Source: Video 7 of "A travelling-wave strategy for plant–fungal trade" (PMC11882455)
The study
The authors built an imaging robot to follow arbuscular mycorrhizal fungi (Rhizophagus) growing with carrot root cultures in two-compartment Petri plates. Roots stay in one compartment; the fungus crosses a barrier into a second, fungus-only compartment lined with cellophane. They track how the hyphal network is built and how material flows inside it.

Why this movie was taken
It shows plates where the fungus crossed the barrier at more than one place, so that separate networks share one compartment. Four panels (2 × 2), each a different plate, show the roughly semicircular fungal compartment; the straight lower edge is presumably the barrier side. Images are label-free and greyscale, stitched from many overlapping tiles (typically about 150 at ×2, every 2 h), so a tile grid is visible. Cyan text gives date, time and plate number; the panels have different dates and span about 8 to 13 days. Red scale bar 1 cm. The strain on each plate is not stated.

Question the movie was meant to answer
How do separate networks in one compartment grow, and does hyphal density change when they meet?

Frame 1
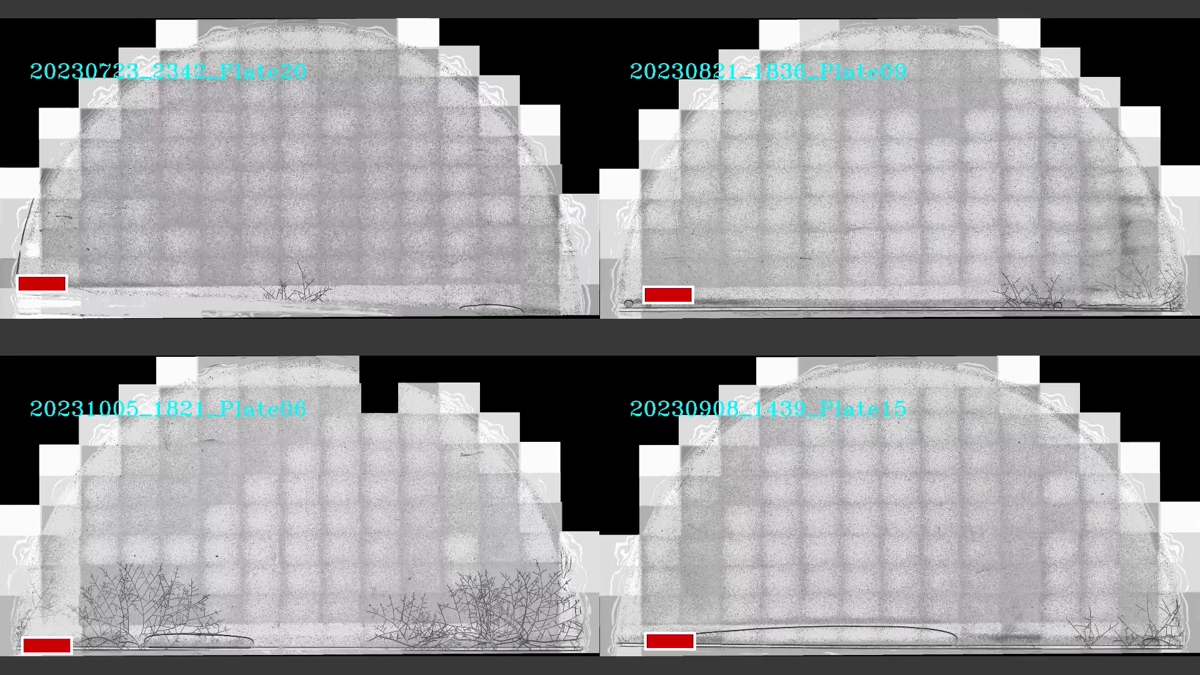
Each network here is a foraging extension of *Rhizophagus*, an obligate symbiont that cannot live on this medium alone. From other work, the fungus takes sugars and lipids from colonised root cells, and its largely non-septate hyphae carry this carbon outward by cytoplasmic streaming while returning phosphate to the root. Growth occurs at hyphal tips: long runner hyphae explore, and lateral branches fill in behind them, increasing the absorbing surface. The carrot roots are out of view, presumably beyond the straight edge, so each colony is fed through its crossing point. The experiment asks how such colonies grow toward one another and whether density changes where they meet: hyphae could stop, interweave or, if compatible, fuse.

At this moment the fungus has only begun to colonise. On Plate20 a single small tuft fans out from mid-barrier. Plate09 has two young clusters toward one end, and Plate15 has sparse growth at one corner, so second entries are not yet clear on every plate. Plate06 is further along, with bushy, repeatedly branched colonies extending nearly 2 cm on both sides of an uncolonised gap. Since the panels start at different stages, this lead probably reflects earlier crossing, not faster growth. Most of the compartment is still unexplored, and Plate06's two sides have not met.

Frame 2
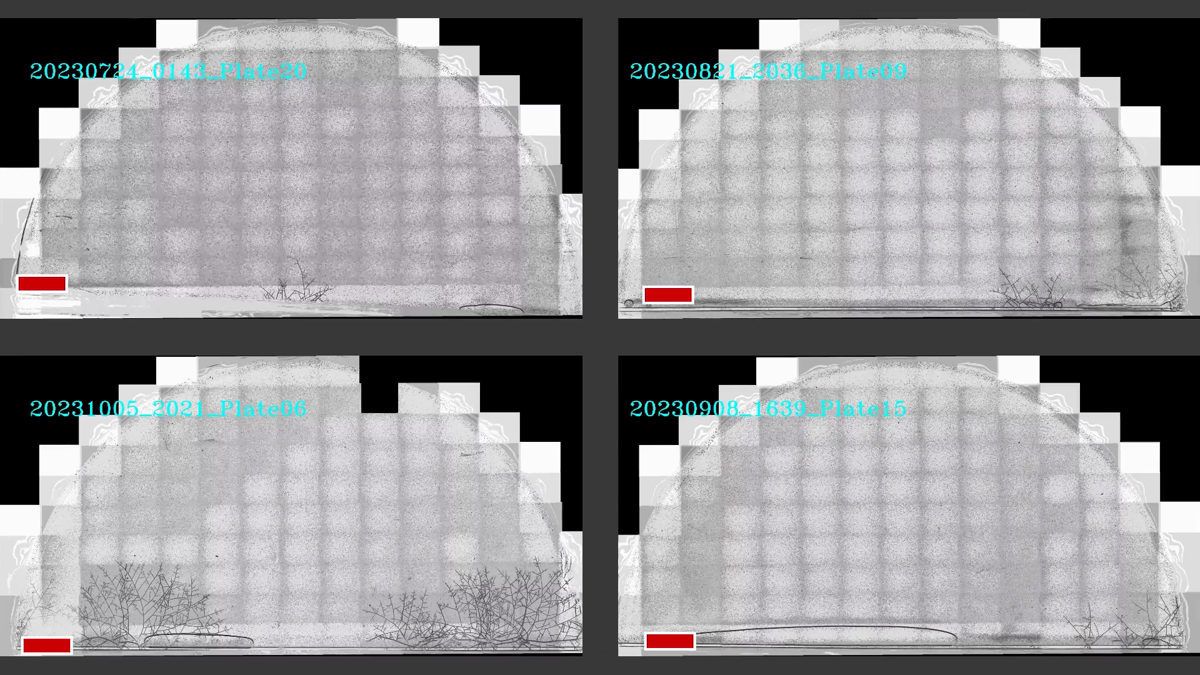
The colonies did not visibly advance over these two hours. Plate20's tuft, the young clusters on Plate09 and Plate15, and both of Plate06's branched colonies keep the same outlines, and the gap between Plate06's two sides is still open. The fungus has not necessarily stopped growing. In other work, *Rhizophagus* runner tips extend by a few hundred micrometres per hour at most, so one interval would add about half a millimetre or less, which is barely resolvable across a compartment this wide. Tip growth and cytoplasmic streaming probably continue below what this view can show.

The hyphae already laid down also stay in place, as expected for a network that expands by adding new tips and branches rather than by moving its existing tubes. The slightly narrower view at the panels' inner edges is a change of layout, not hyphal retraction. With no networks meeting, density at contact remains untested.

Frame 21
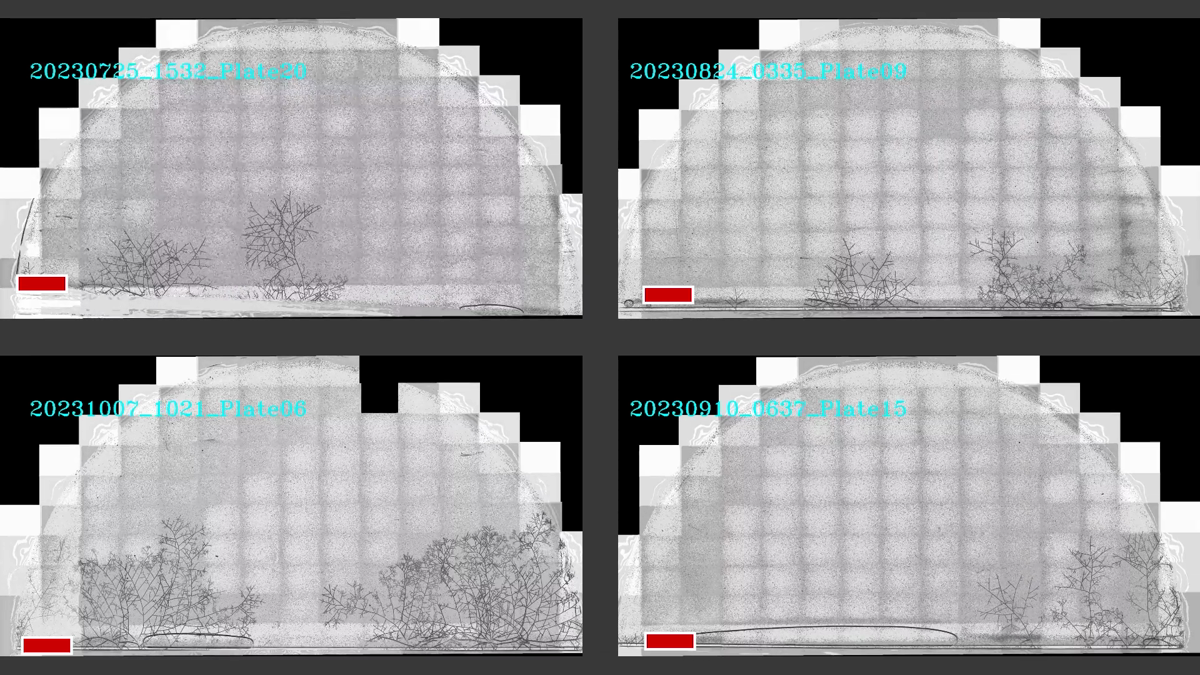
Over about 38 h (55 h on Plate09), the fungus has opened new crossings and pushed its existing fronts outward. On Plate20, one runner from the mid-barrier tuft advanced about 1.5 cm, roughly 0.4 mm per hour, and its daughter branches then spread into a crown; the tuft's flanks grew much less. This is exploration first, filling second, with probably more carbon and cytoplasm flowing to the leading axis.

About 10 h in, a second colony arose farther along Plate20's barrier with no visible link across the medium, so it is most likely a separate entry; a third, tiny tuft now stands in the corner beyond it. Plate09 gained a similar new colony and the first sprig of another, and a separate-looking, sparse one now stands beside Plate15's corner growth. Whether these are connected through the root compartment cannot be seen.

On Plate06, both fronts advanced and the gap beside the barrier narrowed from about 3.4 cm to 1.2 cm. Much of this came from one low runner of the corner-side colony, which curved out into the gap and is now branching at its end. Neither side visibly holds back yet, but they have not touched, so the effect of contact across that gap remains untested.

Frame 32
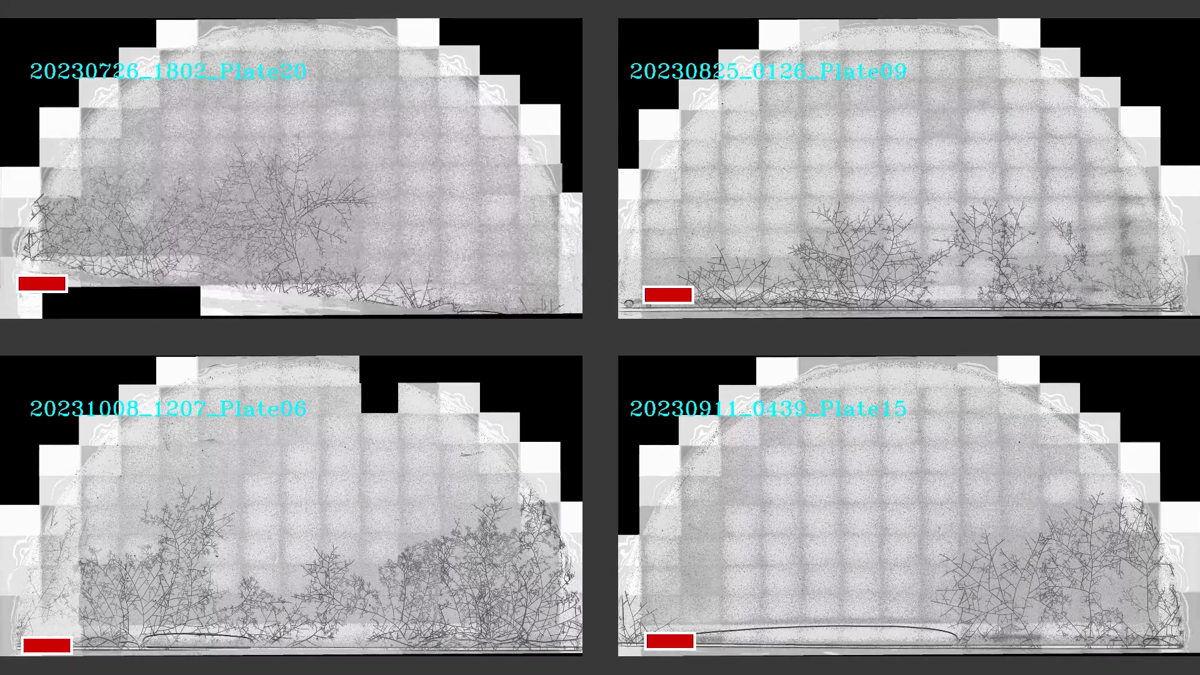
The first clear meetings are now happening. On Plate20, lateral branches of the two colonies grew toward each other and closed the gap about 14 h into the interval. The seam then filled, staying no denser than the flanking interiors, with neither a hypha-free buffer nor a pile-up. This argues against strong avoidance at a distance. It would fit branching that slows as local hyphae accumulate, though whether the hyphae fused or merely interlaced cannot be resolved.

Contact did not halt growth elsewhere: Plate20's crown advanced another 1.2 cm, nearly 0.45 mm per hour, and the corner tuft grew into the second colony's flank. Along the opposite stretch of barrier, three new tufts arose up to 4 cm apart within about 6 h. That is far too fast for one hypha creeping along the barrier, so they are most likely separate entries.

Plate15's neighbouring colonies also merged into one canopy, while fresh growth at its far corner suggests another entry. Plate09 gained a new barrier colony that now borders its neighbour, and a long lateral of the middle colony has reached its far neighbour's side branches. On Plate06, a new small barrier tuft arose in the gap, and runners from both sides have met it and each other beside the barrier; the gap remains open farther out.

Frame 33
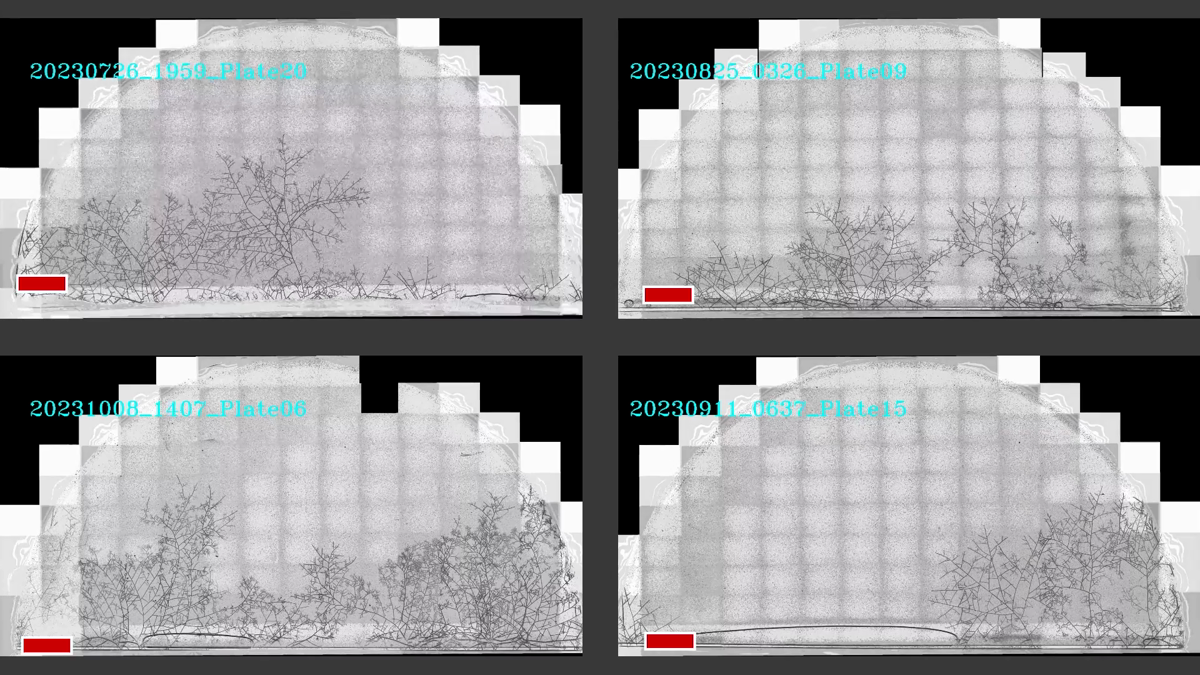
The networks added little that can be resolved in these two hours: at Plate20's earlier 0.45 mm per hour, a leading tip would gain only about 0.9 mm. Its apparent reorganisation comes from better tile alignment, not hyphal thinning or retraction. The colony architecture now reads clearly, with stout trunk hyphae rising from two barrier positions and splitting into progressively finer branches. Trunks probably carry the bulk flow between root and front, while fine branches explore and absorb.

Laterals from both colonies still bridge the meeting zone at a density no higher than their interiors, so the absence of both a hypha-free buffer and a pile-up holds. The short tufts toward the opposite end persist on their separate bases, as expected of extra entries.

Plate09, Plate06 and Plate15 keep their outlines, and Plate06's outer gap remains open.

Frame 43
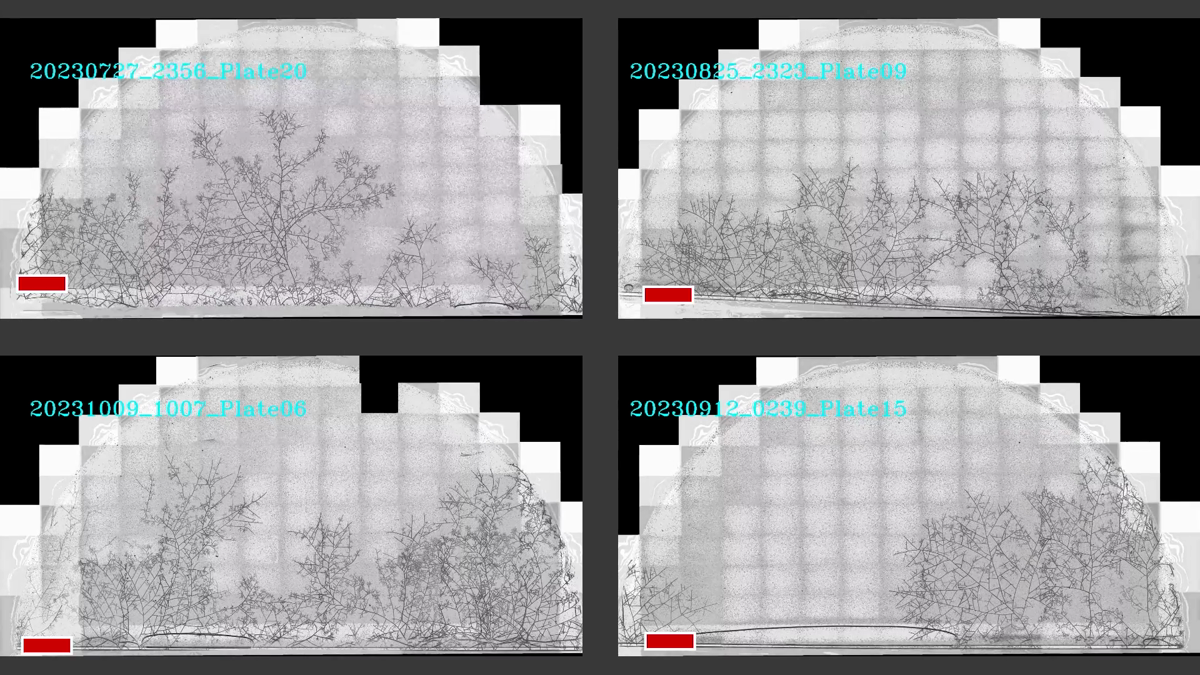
The networks are now extending mainly at their edges, while the established interiors look little denser. That suggests new growth is directed to free ground and branching slows once space is occupied; depletion of phosphate there could be one cause, but this is a guess.

Plate09 shows this best: in 20 h the colony nearest the corner grew about 1 cm outward and toward the corner, and its laterals met those of the middle colony, making a continuous mesh with no bare strip or obvious dense ridge. The middle and far colonies have also met: their long laterals now cross above the barrier and enclose a bare pocket that their hyphae have not entered.

Plate20's crown gained about 0.7 cm over 28 h, roughly 0.25 mm per hour, slower than before, while one side axis pushed farther. The barrier tufts opposite became tree-like colonies with their own basal trunks, which favours separate entries over creeping barrier growth.

Plate15's canopy advanced into empty medium and its far-corner colony enlarged. Plate06's fronts rose about 0.5 cm, but the outer gap persists.

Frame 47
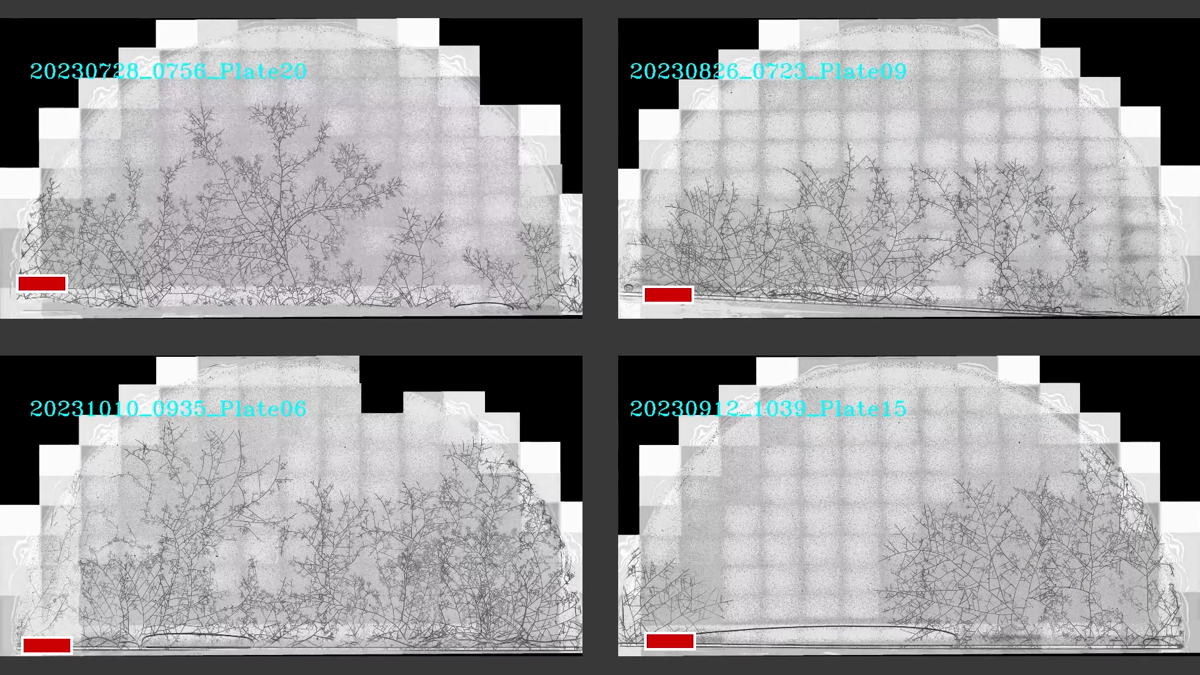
Plate06's networks are now joining up across the gap, which supports the idea that these colonies tolerate one another. In about 23 h there (8 h on the other plates), the tallest front rose roughly 0.7 cm, near 0.3 mm per hour, and spread toward the centre. The tree-like growth standing in the former gap is an outgrowth of the corner-side colony: its stem runs back along the low runner that curved out of that colony, so its mesh with that side is one network filling in.

The true meeting is on its other side. There its laterals have reached those of the opposite colony in the upper gap, joining above the contact already made beside the barrier and enclosing bare pockets, so infilling still trails the fronts. Neither side recoils, and no ridge forms; fusion remains unresolved.

Plate20's crown adds 1–2 mm, mainly as fine branches at its tips, while its trunks persist. Plate09's and Plate15's fronts gain a few millimetres into open medium, so extension continues where space is free.

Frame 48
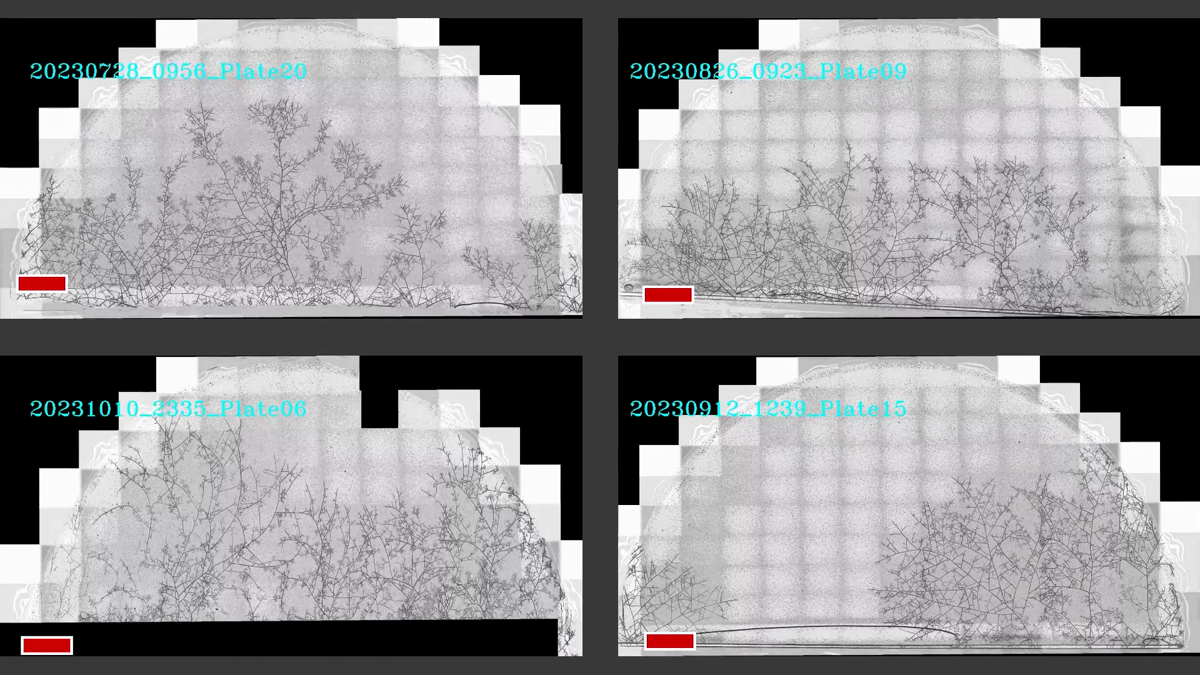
Plate06's networks keep pushing outward while the open ground between them fills. About 14 h passed there, against two on the other plates. Scaled to its tiles, the tallest front gained about 0.3–0.5 cm, roughly 0.2–0.3 mm per hour, so contact with neighbours has not obviously slowed leading tips. The apparent greater height and thinning reflect a vertically stretched mosaic missing its barrier rows, not a growth burst or dieback.

Side axes on the tall colony also lengthened a few millimetres toward the rim, and the tips of the tree-like outgrowth in the gap rose by a similar amount. Between these two, laterals now cross more widely in the upper part of the gap, again without visible recoil, while bare pockets persist lower down. Tips probably draw on carbon still arriving through older trunks, with infilling behind. The stretch rules out comparing seam density here.

Plate20, Plate09 and Plate15 show no clear change, as expected over two hours.

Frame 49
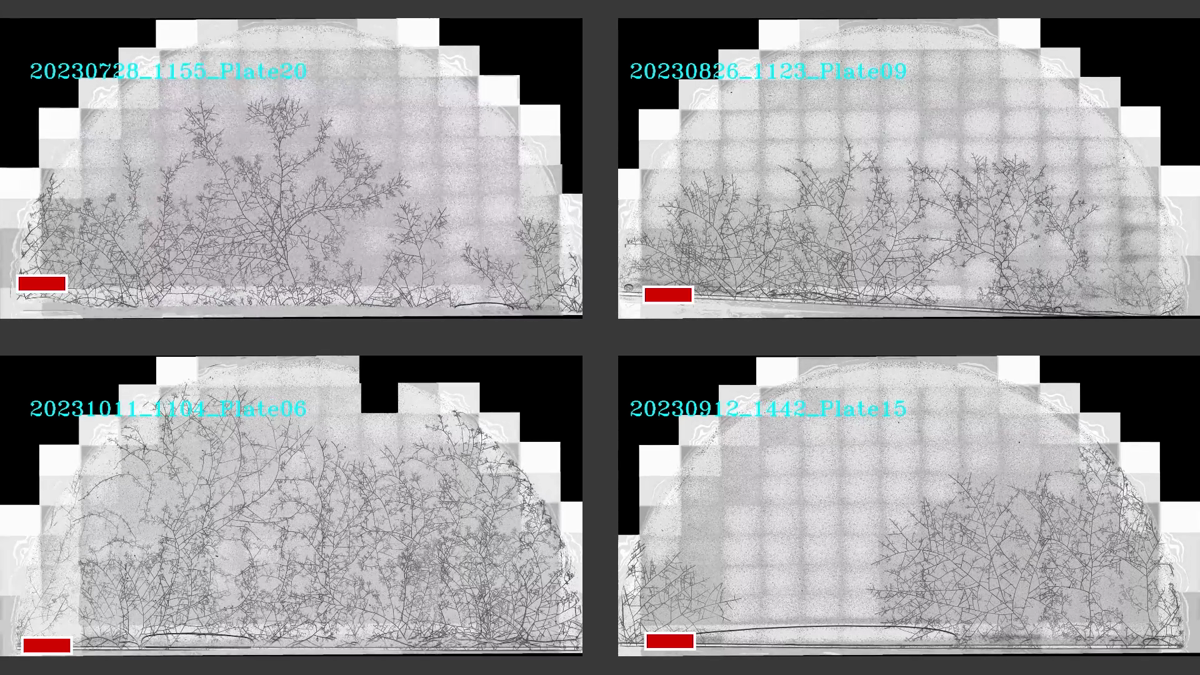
On Plate06, the fungus keeps investing in exploratory tips even though its networks now mesh behind them. Over about 11.5 h there (two on the other plates), measured against the tile grid, the tallest front gained roughly 0.4 cm, or 0.3–0.4 mm per hour, bringing its tips close to the far rim. A curved side axis lengthened by a similar amount, and the neighbouring tips of the tree-like outgrowth in the former gap rose about 0.3 cm. Hyphae that had already reached the rim gained little, suggesting that lack of free medium stops tips locally while others continue.

The dense basal mesh is mostly older growth restored to view with the missing barrier rows, not a burst of branching. It suggests that the fungus saturates old ground near its entries while the outer canopy stays open. Between the tall colony and the outgrowth, laterals interlace without a hypha-free strip, though rounded bare pockets persist. Fusion remains unresolved.

Plate20, Plate09 and Plate15 show no resolvable change.

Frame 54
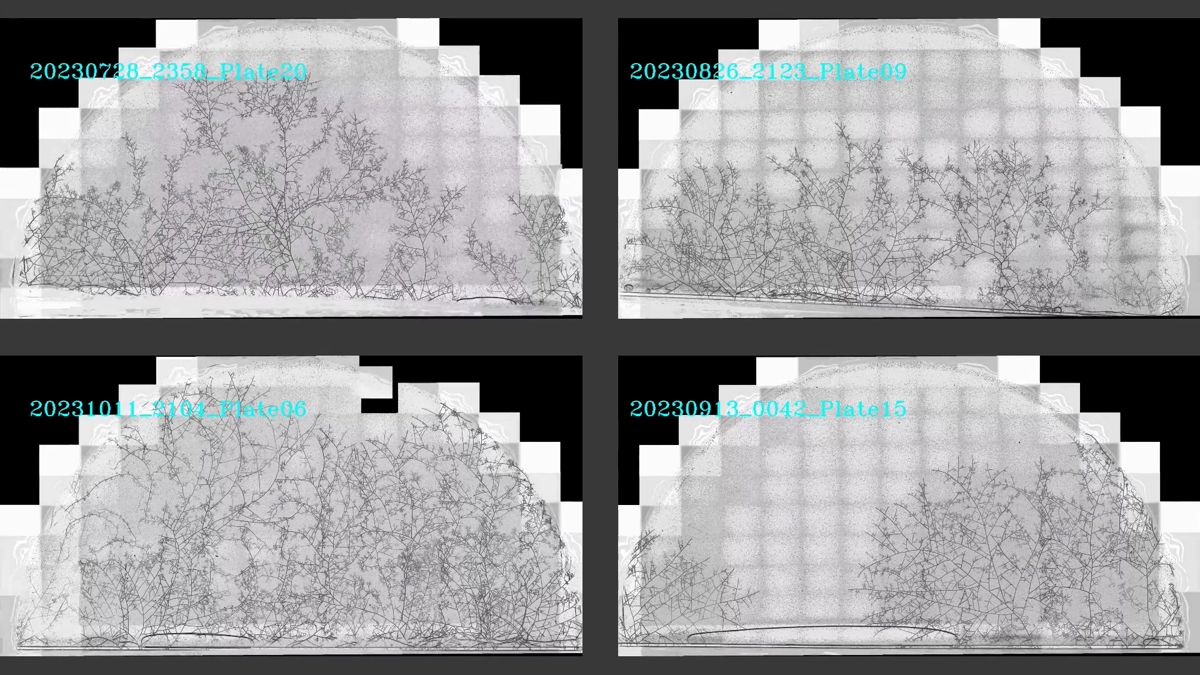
The fungus is still putting its growth into free ground, most clearly on Plate15. Over 10 h there, runner tips of the far-corner colony and of the main canopy each advanced a few millimetres along the barrier, narrowing the bare medium between them from nearly 3 cm to about 2 cm. That is roughly 0.3–0.5 mm per hour per side, with neither front slowing or turning away. Sparse leading hyphae precede the denser mesh, so exploration again comes before infilling.

Plate09's tallest tips rose a few millimetres, while bare pockets near the barrier persist between its middle and far colonies, suggesting that supply favours outer tips over older gaps. Plate06's upper canopy advanced slightly in the remaining open space, and its shared mesh shows no obvious thickening at the seams.

Plate20's crown and side colonies appear taller, but most of this arrives in one step with a stitching change, so the 12 h gain there is uncertain. Fusion remains unresolved.

